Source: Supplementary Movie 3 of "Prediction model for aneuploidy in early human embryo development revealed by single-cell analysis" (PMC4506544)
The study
The authors thaw human zygotes that were frozen at the two-pronuclear stage in earlier IVF cycles, film them in culture up to about the eight-cell stage, then take them apart into single cells. Some cells are tested for chromosome number and others for gene expression, and both are compared with the timing and form of the divisions.

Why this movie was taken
It is one of a set of side-by-side examples of how individual embryos divide. Two embryos are shown, each in its own microwell of a culture dish: left, label V3D2, the comparison embryo; right, label V5D2, the embryo of interest. Brightfield, 10x objective, no fluorescent marker or stated treatment; one image every 5 min. Each panel has its own clock at top right, partly cut off at the edge. Multiplane images (10 focal planes were taken per capture), labelled "Multiplane capture", follow the time-lapse at the end. No scale bar is given.

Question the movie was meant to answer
How does each embryo divide over time, how many cells does each division produce, and do the two embryos differ?

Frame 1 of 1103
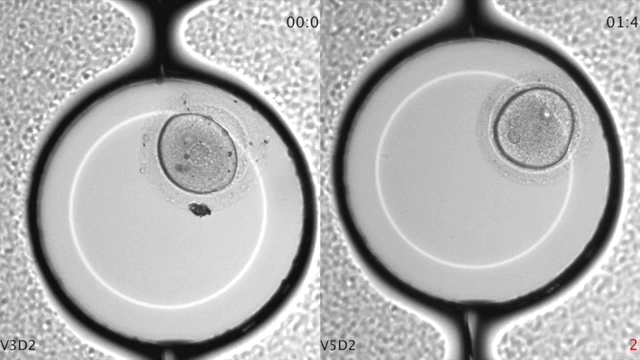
Each microwell holds one human zygote, a single large cell inside its zona pellucida, the glycoprotein shell that will keep the daughter cells together. Known biology sets the expectation: the maternal and paternal pronuclei replicate their DNA, move together and break down. Their chromosomes then join a spindle, whose poles are usually organised by sperm-derived centrosomes, and a furrow splits the egg in two. Cleavage then partitions the cytoplasm without growth, running largely on maternal RNA and protein until the embryo's own genome is broadly activated around the four- to eight-cell stage. Checkpoint control is thought to be weak in these first divisions, so a faulty spindle can give abnormal cell numbers or mis-sorted chromosomes. The movie probes this by counting the products and timing of each division.

Both embryos are still undivided, with no furrow. V3D2 is slightly oval, with a faint rounded structure near its centre that is probably pronuclear, plus several dark cytoplasmic inclusions. V5D2 is rounder and granular; the small, smooth-edged body near its cortex could be a vacuole or a pronucleus, and one plane cannot decide. The embryos were frozen at the two-pronuclear stage, so both are probably awaiting first mitosis. Their clocks differ, so timing must be read separately for each.

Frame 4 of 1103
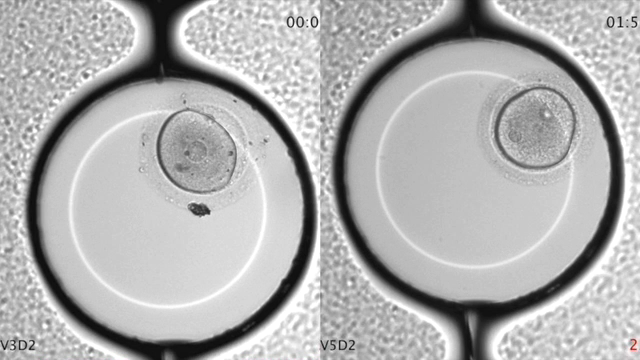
V3D2 is still before its first mitosis. Its central rounded structure now has a crisp, continuous border, which strengthens the pronuclear reading: the nuclear envelope is apparently still intact, so a spindle cannot yet have captured the chromosomes. The sharper border could reflect a small change in focus or a slight roll of the cell rather than growth of the pronucleus, and a second pronucleus may overlap it or lie outside this plane.

The cell outline also shifts in a single step, becoming less evenly oval, with a blunt corner at one end and a flattened side. This is not a cleavage furrow, because no opposing indentation pinches the cell. A freshly thawed zygote may still be adjusting its volume and cortical tension as water re-enters, though one step cannot separate that from rotation.

V5D2 barely changes. Its smooth-edged body near the cortex persists, still undecided between pronucleus and vacuole, and its clock ticks from 01:4x to 01:5x without any sign of division.

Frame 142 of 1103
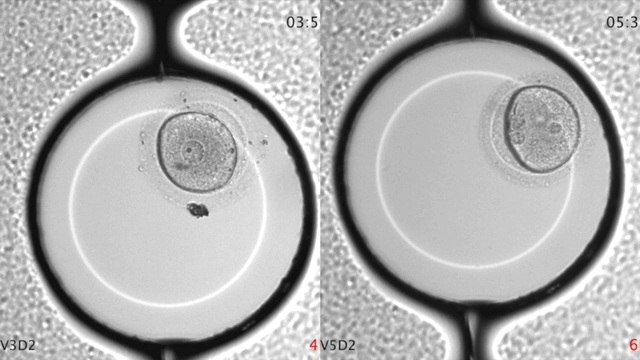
Neither zygote has divided after nearly four hours, but V3D2 now shows that it is two-pronuclear: between about 01:1x and 01:5x a second circular border comes into view, overlapping the first and pressed against it. Maternal and paternal pronuclei have evidently met near the cell centre but not broken down. The second then slips out of the focal plane while the first stays clear. The dark spot now inside that border could be nucleolar or an overlapping inclusion. V3D2 also rounds up, consistent with recovery after thaw.

V5D2's cortex and contents are far more mobile. A shallow dent forms on one flank and relaxes; the opposite flank then flattens and withdraws from the zona, opening perivitelline space. This suggests shifting actomyosin tension, perhaps with volume change, but no furrow cuts across the cell. The single smooth body becomes a close pair, one smooth and one textured, that shifts toward the flattening cortex, while a third body appears toward the other side. Each is only about 0.6 times as wide as V3D2's pronucleus, so the pair could be polar bodies lying over the cell. A slow roll would carry structures on its near and far faces in opposite directions.

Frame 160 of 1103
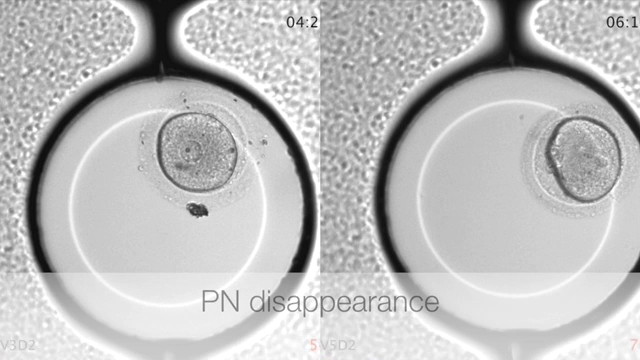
Neither zygote has yet lost a pronucleus in this view, although the authors' "PN disappearance" caption has begun. V3D2 keeps its round pronuclear outline and central dark spot at 04:2x. In V5D2 the third body blurs by 06:1x without vanishing, so Cdk1-cyclin B may be close to dismantling a nuclear envelope there, but one focal plane cannot show that this body is a pronucleus at all.

The pair of bodies in V5D2 reaches the withdrawn flank and becomes hard to separate from the cell edge; by 06:1x a small body projects beyond that edge into the perivitelline space. This makes polar bodies sliding round the surface likelier than pronuclei for the pair, so their fading is not envelope breakdown. In other human zygotes second polar bodies often crawl, ruffle or fragment at this stage (PMC11989818).

The same flank turns from smoothly flattened to ruffled and notched over about 40 minutes. Uneven actomyosin contraction or blebbing of the zygote could do this, and overlapping polar bodies probably add to it. No furrow crosses the cell.

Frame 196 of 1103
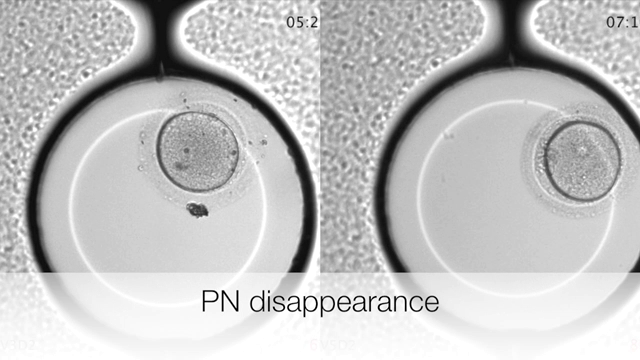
Both zygotes now appear to have entered first mitosis, though neither has a furrow. V3D2 gives the clearer evidence: its round pronuclear border is complete at 04:4x, broken by 04:5x and gone by about 05:0x, leaving evenly granular cytoplasm. Its nuclear envelope has probably disassembled, giving spindle microtubules access to the chromosomes, which are invisible here. The central dark spot outlasts the border, so it is more likely a cytoplasmic inclusion than a nucleolus, which would normally disperse.

V5D2's notched flank persists until 06:3x, then springs out into a nearly round outline by 06:5x and stays smooth. The abruptness suggests a change in cortical actomyosin tension, perhaps mitotic rounding, rather than slow swelling. Small vesicles left in the perivitelline space beside that flank may be shed blebs or polar-body fragments. V5D2's third body stays faintly discernible to about 06:4x and is lost as the cell rounds, consistent with pronuclear breakdown then, although its small size and the accompanying shape change leave rotation or loss of focus open.

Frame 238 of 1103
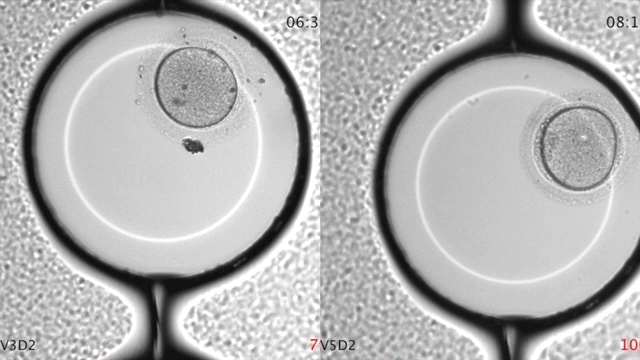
Both zygotes are still in the first mitosis, and neither has a furrow. V5D2's cortex has become mobile again. The nearly round cell of 07:1x skews into a blunt-cornered oval by 07:3x–07:4x, flattening along one oblique side. By 08:0x–08:1x the flattening lies on the flank opposite the formerly notched one, where perivitelline space opens. Because the flattening shifts position instead of deepening as an ingression, uneven actomyosin tension is more likely than a fixed cleavage plane. Elongation driven by an anaphase spindle is possible, but the spindle is invisible here.

The formerly notched flank now bulges toward the zona, and faint rounded texture is visible just inside its edge. This could be polar bodies or vesicles overlapped by the cell, which would weaken the pronuclear reading of the earlier pair.

V3D2 stays round and evenly granular to 06:3x, more than an hour after its pronuclear border vanished. Human zygotes commonly take around two to three hours from breakdown to cleavage, so neither is clearly delayed.

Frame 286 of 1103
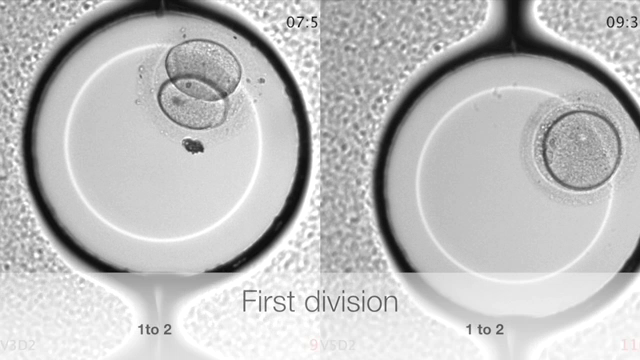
V3D2 completes its first cleavage, one cell becoming two, while V5D2 is still a single cell. V3D2 stays round until 07:2x, lengthens and becomes uneven along its flanks by 07:4x, and by 07:5x is two rounded blastomeres of roughly similar size. The long quiet period probably covers spindle assembly and chromosome alignment. Anaphase would then stretch the cell and direct RhoA to the equator, where an actomyosin ring cuts it in two. The lengthening lies roughly along the line joining the later daughters, which fits that sequence. Their outlines overlap, so the division plane is tilted to the view. The dark inclusions are simply shared out as passive cytoplasm; chromosome segregation cannot be judged.

V5D2 loses its skewed shape and becomes almost circular by about 09:1x, so the earlier flattening was not the start of cleavage. It has no furrow at 09:3x despite the "1 to 2" caption, but roughly three hours after apparent breakdown this is not clearly a delay. The rounded body still seen beside its formerly notched flank favours a polar body or vesicle there.

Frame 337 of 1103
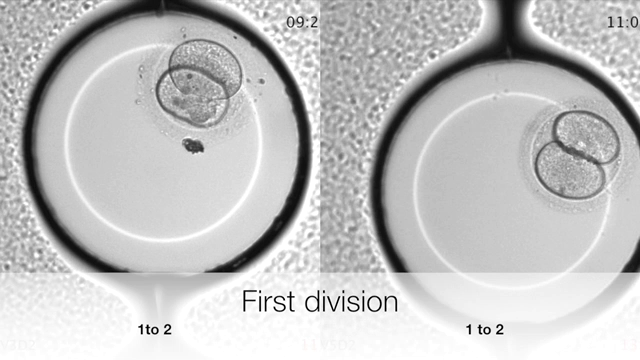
V5D2 completes a bipolar first cleavage, giving two blastomeres of similar size. The near-circular cell of 09:3x elongates by 09:5x, has opposing furrows at 10:0x and is two cells by 10:1x, so ingression takes only about ten minutes. Furrows on both flanks fit an equatorial actomyosin ring, probably positioned by the anaphase spindle. Its apparent pronuclear loss precedes cleavage by about three and a quarter hours, against about two and three-quarters in V3D2, but the uncertain breakdown time limits that comparison. An even split does not show that the chromosomes segregated correctly.

Small vesicles or polar-body fragments sit in V5D2's cleft beside the formerly notched flank, then become hard to see as the daughters press together. By 11:0x the contact is thick and beaded, probably ruffled membrane or trapped vesicles remodelling after cytokinesis.

V3D2 remains two-celled but ruffles similarly. From about 08:2x a scalloped, folded patch spreads from the contact across one daughter, and by 09:2x that cell's outline is dented. Because V3D2's contact is tilted, the patch may be the ruffled contact seen face-on, much as V5D2's is seen edge-on. It does not form another cell.

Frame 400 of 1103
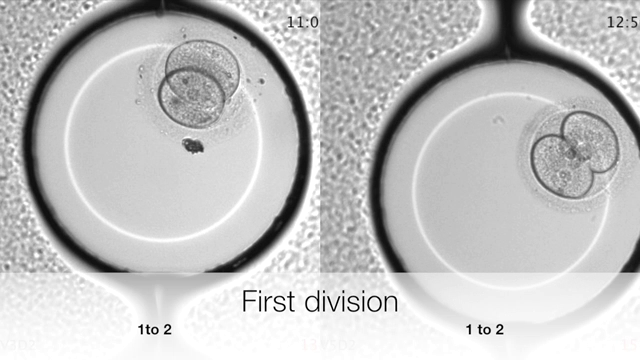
Both embryos remain two-celled and are probably settling into interphase. In V3D2, the folded daughter loses its dent and rounds up smoothly between about 10:1x and 10:4x, so the ruffling was a transient cortical episode after cytokinesis, with actomyosin tension probably evening out again. A small rounded structure then becomes clearer near it, possibly a re-formed nucleus, though an inclusion or vacuole is also possible.

V5D2's daughters shift against each other inside the zona, turning their contact more steeply. The thick, beaded contact gradually resolves into a compact cluster of rounded bodies near its centre, probably trapped vesicles or polar-body fragments collected as the membranes remodel.

From about 12:1x the more granular daughter contains a small group of ringed bodies with dotted interiors, away from the contact, and by 12:3x its sister shows a couple of fainter ones. About two hours after cleavage, chromosomes left in separate groups could each be gaining an envelope, making a multinucleated cell; vacuoles would look similar, and one plane cannot decide. Neither embryo shows a new furrow, as expected this early in a second cycle that lasts around eleven hours in other human embryos (PMC11540439).

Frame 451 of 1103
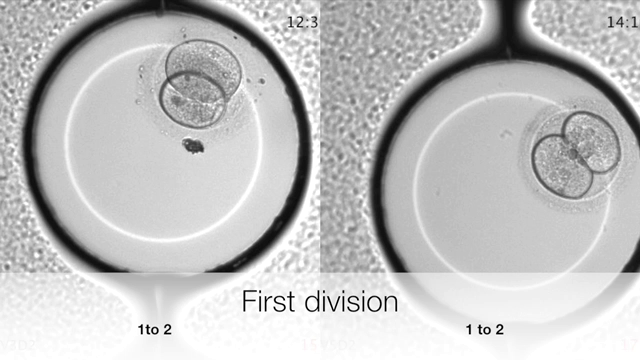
Both embryos stay in a two-cell interphase, about four and a half hours after cleavage in V3D2 and about four in V5D2. No daughter elongates or furrows. Human blastomeres usually replicate their DNA early in this cycle and then spend a long G2, so they are probably duplicating chromosomes or preparing for mitosis, neither of which is visible here.

The clearest change is at V5D2's contact. The outer part of the cluster of rounded bodies thins by about 13:3x, leaving a nearly straight interface with a dark body near its middle and smaller ones beside it. The daughters are probably pressing together, perhaps through weak cadherin adhesion and relaxing cortical tension, while some trapped vesicles disperse, are taken up or leave the focal plane.

The ringed bodies of the granular daughter persist as a close pair or small group through this interval, sharper at some times than at others. Several small nuclei in one blastomere would stay grouped like this, but so might vacuoles. The sister still shows fainter rings. V3D2's daughters keep smooth cortices, so the earlier ruffling has not returned.

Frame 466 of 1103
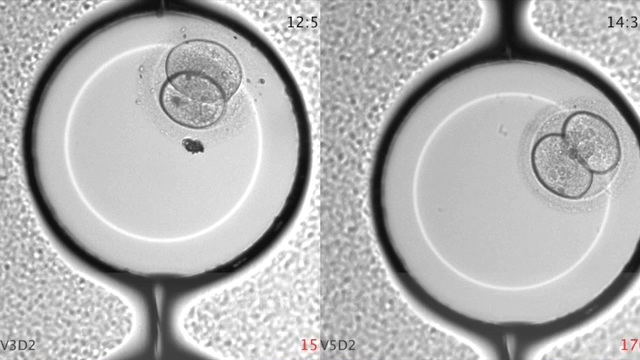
Both embryos stay in two-cell interphase over these 20 minutes or so. None of the four blastomeres rounds up, lengthens or furrows, so any DNA replication or G2 preparation is going on without a visible change in shape. The steady outlines suggest that cortical tension is balanced for now in both embryos, including V3D2's previously ruffled daughter.

In V5D2, a dark body and a smaller neighbour remain lodged in the middle of the contact, so these last vesicles or polar-body fragments are not being cleared quickly. A pale, rounded body lies in one daughter just beside them throughout; it could be an interphase nucleus or a vacuole. In the granular daughter about three small ringed bodies sharpen together by 14:3x. They are the group already seen there, coming back into focus, rather than vesicles drifting past. Their dotted interiors fit nucleolar precursors inside several small nuclei, but without a DNA label vacuoles cannot be excluded.

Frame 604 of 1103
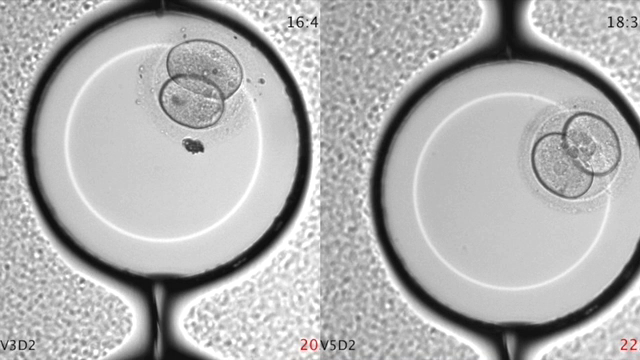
Both embryos remain two-celled about nine hours after cleavage in V3D2 and eight in V5D2. No blastomere furrows, so both still fit the long second cycle, probably nearing the end of G2.

V5D2's interior is reorganising. In the granular daughter the small ringed bodies stand close together at 14:3x-15:5x and appear as two abutting rings by about 16:0x. One then looks larger than the other, and from about 16:3x a single larger ring lies near the cell centre and persists to 18:3x. Its central position, persistence and dotted contents suggest an interphase nucleus. Smaller nuclei may have come together or left the focal plane, so a single ring does not prove that the cell has one nucleus. Vacuoles merging would look similar.

The sister shows several rounded bodies clustered beside the contact, increasingly distinct after about 17:1x. They could be multiple nuclei, vacuoles or overlapping fragments.

V3D2's daughters become slightly more oval, and their overlap is reduced by 16:0x-16:4x, probably through resettling or closer contact. This could precede division, but neither daughter yet shows an ingression.

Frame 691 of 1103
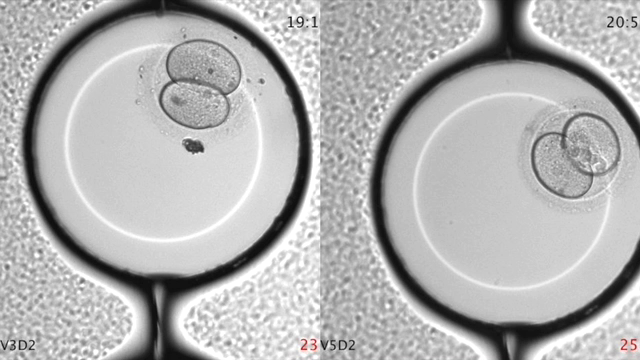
Both embryos remain two-celled, about eleven hours after cleavage in V3D2 and ten and a half in V5D2. No blastomere has a furrow, so they are probably in late G2 approaching second mitosis, which is still within the usual range.

V3D2's daughters rearrange most. Their overlap shrinks between about 17:1x and 17:5x, then they hold a broad, gently curved contact to 19:1x, with one daughter elongated along it. Adhesion and cortical tension may be flattening them together, but a slow roll bringing the interface more edge-on would look similar. Small rounded bodies at this contact come and go, so they are probably vesicles near the focal plane.

In V5D2, the larger ring near the granular daughter's centre remains traceable to 20:5x, although its contrast varies. If it is a nucleus, its envelope is still intact and this cell has not yet reached prometaphase. The sister's cluster beside the contact persists, now with bright-edged outlines, favouring durable vacuoles or fragments over passing debris; multiple nuclei remain possible.

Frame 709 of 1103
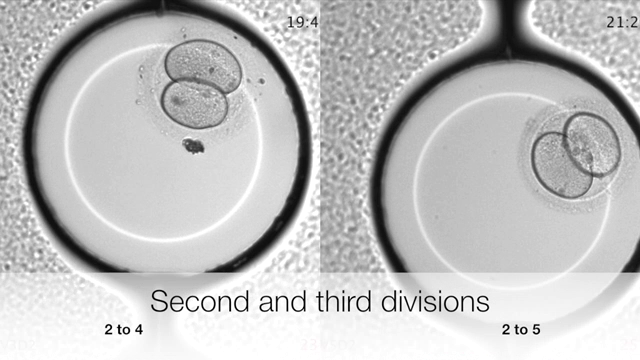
V5D2 is probably entering its second mitosis, though no furrow is visible. In the granular daughter the central ring stays traceable until about 21:1x and then disappears between one image and the next, within about five minutes, leaving even cytoplasm. If it was a nucleus, its envelope has just broken down, freeing the chromosomes for a spindle; the unchanged cell outline makes a simple roll less likely, but a focus shift could still hide it. The sister becomes more oval and its bright-edged cluster thins to a few bodies beside the contact. Cortical tension and the enclosed or overlapping vesicles are probably rearranging; early spindle elongation is only a guess.

V3D2 remains two-celled at 19:4x, with little change in its smooth, oval daughters.

The authors' captions announce "2 to 4" and "2 to 5", but neither is visible yet. Two ordinary divisions give four cells. Five would require an extra product, for example from a blastomere splitting three ways around a tripolar spindle, or from another division soon afterwards.

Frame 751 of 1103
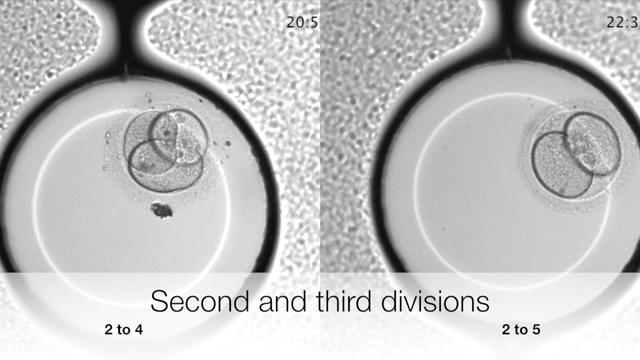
V3D2 begins its second round of cleavage and becomes three-celled, while V5D2 stays at two. One V3D2 blastomere is still a smooth oval at 19:5x and is two rounded, overlapping daughters of similar size by 20:0x, about twelve hours after the first cleavage. The daughters separate roughly along the parent's former long axis, so its earlier elongation along the contact probably helped orient the spindle; Hertwig-type alignment with cell shape would do this, though the spindle is not visible. Two products fit a bipolar division.

The sister shows no furrow by 20:5x, nearly an hour later, but overlaps more with the new daughters as the cells repack inside the zona. The blastomeres are probably running slightly different cell-cycle clocks; a brief three-cell stage is common in human embryos.

V5D2 has no furrow by 22:3x, over an hour after its candidate nuclear ring faded. Mitosis remains possible, but focus loss is not excluded. The bodies beside the contact in its sister persist, favouring stable vacuoles or fragments.

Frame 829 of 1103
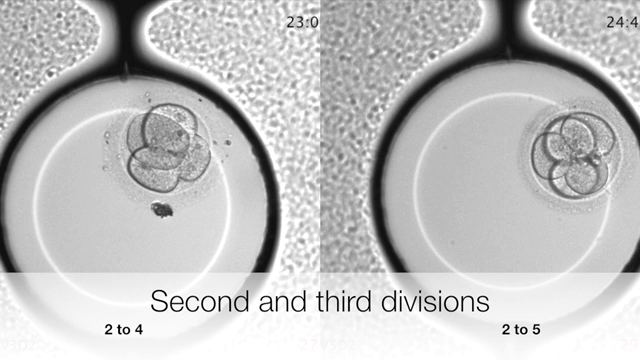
V5D2 goes from two cells to five in about 45 minutes, and one blastomere makes three of them. The blastomere with the persistent bodies divides first: a second, overlapping outline appears by 22:5x and two rounded cells lie one above the other by 23:1x, an ordinary two-way split at different depths. Its granular sister stays smooth until 23:3x, about two and a half hours after its candidate nuclear ring vanished. It is then notched on both sides in one image, and in the next, at 23:4x, its place is taken by three cells: one beside the notch and two overlapping below. The other two cells keep their outlines meanwhile, so all three come from this parent.

Three products within about ten minutes leave no time for another cell cycle. Furrows form between spindle poles, so a tripolar spindle is likely, and this is the daughter that earlier held several ringed bodies. The spindle is invisible, and two furrows minutes apart would look similar. In other human embryos, three-way splits at this division gave cells missing whole chromosomes (PMC5575028).

V3D2's remaining blastomere splits in two between 20:5x and 21:0x, about an hour after its sister, completing an ordinary 2-to-4 round; the four cells then repack in overlapping layers.

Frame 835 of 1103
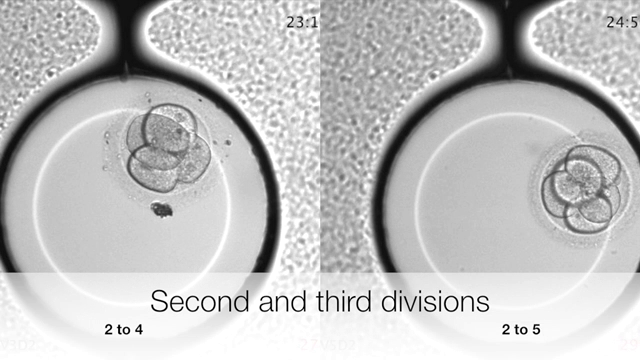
V5D2's cells have changed their arrangement without visibly dividing. Between 24:4x and 24:5x the overlapping outlines reorganise in a single step and then hold still. The whole microwell jumps in the same step, so the dish was probably moved and the embryo rolled, perhaps with a shift in focus. Cortical tension or adhesion would be expected to remodel the contacts more gradually.

The new view supports five cells. One large, round blastomere lies across the middle, with four others around it, one of them faint beside the small bodies. The darker lens near the lower cells is where two blastomeres overlap, not a sixth cell. The roll is small enough that each cell can be matched to its place before it: the central cell and the one above it are the two products of the body-bearing parent, and the side cell and the two overlapping lower cells are the three products of the granular one. The small bodies remain lodged among the cells, fitting durable vesicles or fragments. No nucleus can be assigned to each cell.

V3D2 stays at four smooth blastomeres, with no new furrow by 23:1x, as expected about two hours after its last cleavage.

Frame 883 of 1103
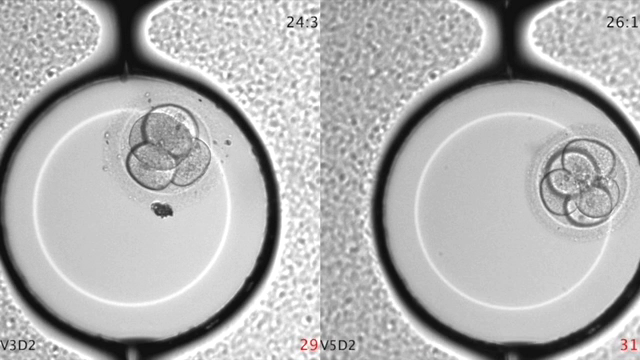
Neither embryo adds a cell after the second round of cleavage. V3D2 still has four blastomeres at 24:3x, about three and a half hours after its last division, so it is probably early in its third cycle, which in human embryos usually lasts many hours. Its lower cell loses a blunt corner and becomes rounder, and its boundary with a neighbour becomes clearer. Cortical tension is probably evening out as the contacts settle.

V5D2's five cells hold almost still until about 26:0x, then shift in one step between consecutive images while the microwell stays in place. The cells and the zona move together, so the embryo has rolled or slid inside its well; gradual repacking by adhesion or cortical tension would not move the zona. The roll uncovers more of the rounded side cell and broadens the overlap of the lower pair without adding an outline. The small bodies persist near the cells' meeting point. The steady arrangement before the step suggests that the three-way division has ended and its products stay separate rather than fusing back.

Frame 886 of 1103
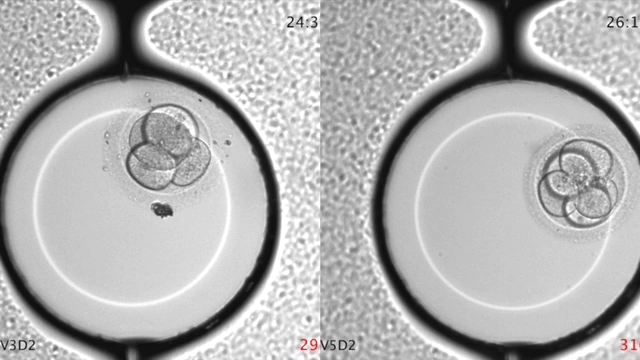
Neither embryo divides in this short interval. Both are probably early in the next cell cycle, when cleavage-stage cells replicate DNA without changing shape. V3D2's four smooth blastomeres hold their outlines and contacts, so their cortical tension and adhesion appear balanced for now.

V5D2 shifts slightly in one step. Its cells move largely together with the zona, so this is probably a small settling or roll of the whole embryo rather than contraction by individual blastomeres. Its outlines fit five cells: three sharply bordered and two with thick, blurred borders, probably lying at another depth. The granular round patch among the lower cells is best read as the overlap of one sharp and one blurred cell, not a sixth product. The two blurred cells come from different parents, one from each second division, so both sibling groups span the depth of the embryo. Whether each product has a nucleus still cannot be seen. The small bodies stay lodged where the cells meet, as expected for durable vesicles or fragments.

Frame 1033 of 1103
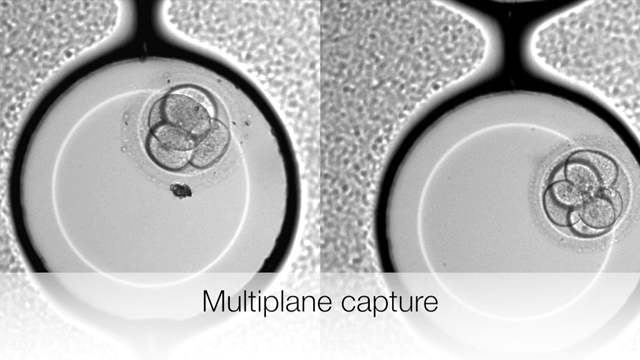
Neither embryo is shown developing here. The clocks are gone and this is now a focal series, so blastomeres sharpen and fade because the focal plane moves through them, not because they divide or reshape.

The series supports four cells in V3D2. Three stand out first, then another broad outline becomes clear beneath or above the uppermost one, so the blastomeres are stacked, not flat. This fits a roughly tetrahedral packing, which human embryos commonly reach when the two second-division spindles lie at different angles. Its dark inclusions sharpen in different planes, so they lie at different depths in the cytoplasm.

V5D2 resolves into five cells on two levels. Two sharpen in the first planes, the large central cell and one lower cell, and their borders thicken as they leave focus. The other three, one above, one beside and one partly hidden behind the lower cell, become sharp in the middle planes. The round patch among the lower cells is where two of them overlap. The small bodies near the junctions persist through several planes, favouring fragments or vesicles with real depth. No plane shows one clear nucleus per cell, so an anucleate product and unequal chromosome sharing both remain untested.

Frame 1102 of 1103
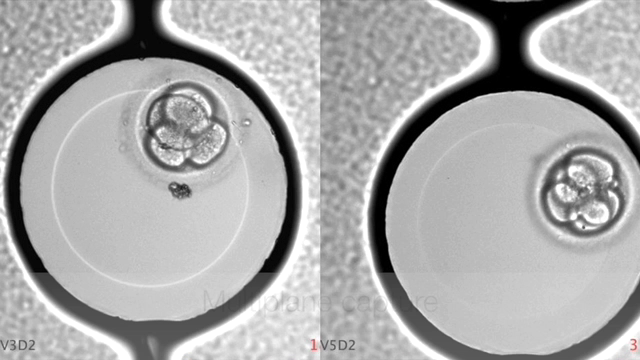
The focal series ends with no new division in either embryo: the planes move further through the same cells, so thickening borders and brightening cytoplasm are defocus, not cortical or cytoplasmic change. V3D2 still resolves as four blastomeres of broadly similar size. Dark inclusions in one lower cell sharpen late, so maternal cytoplasm was shared out unevenly in detail but in comparable volumes.

V5D2's lower pair remains overlapped: the bright round patch is the shared area, and the crescents below and beside it are the uncovered parts of the two cells. With the central, upper and side cells this makes five sizeable blastomeres. Small rounded bodies stay visible at the margin and junctions, consistent with vesicles or fragments that were there before the abnormal division.

The embryos therefore differ at the second round: V3D2 goes from one to two to four cells, V5D2 from one to two to five, because one of its two blastomeres split three ways. A tripolar spindle, perhaps from extra or split centrosomes, remains my best guess. Brightfield shows neither spindle nor chromosomes. Single-cell chromosome testing could show whether the three siblings are mis-sorted while the other two cells are not.

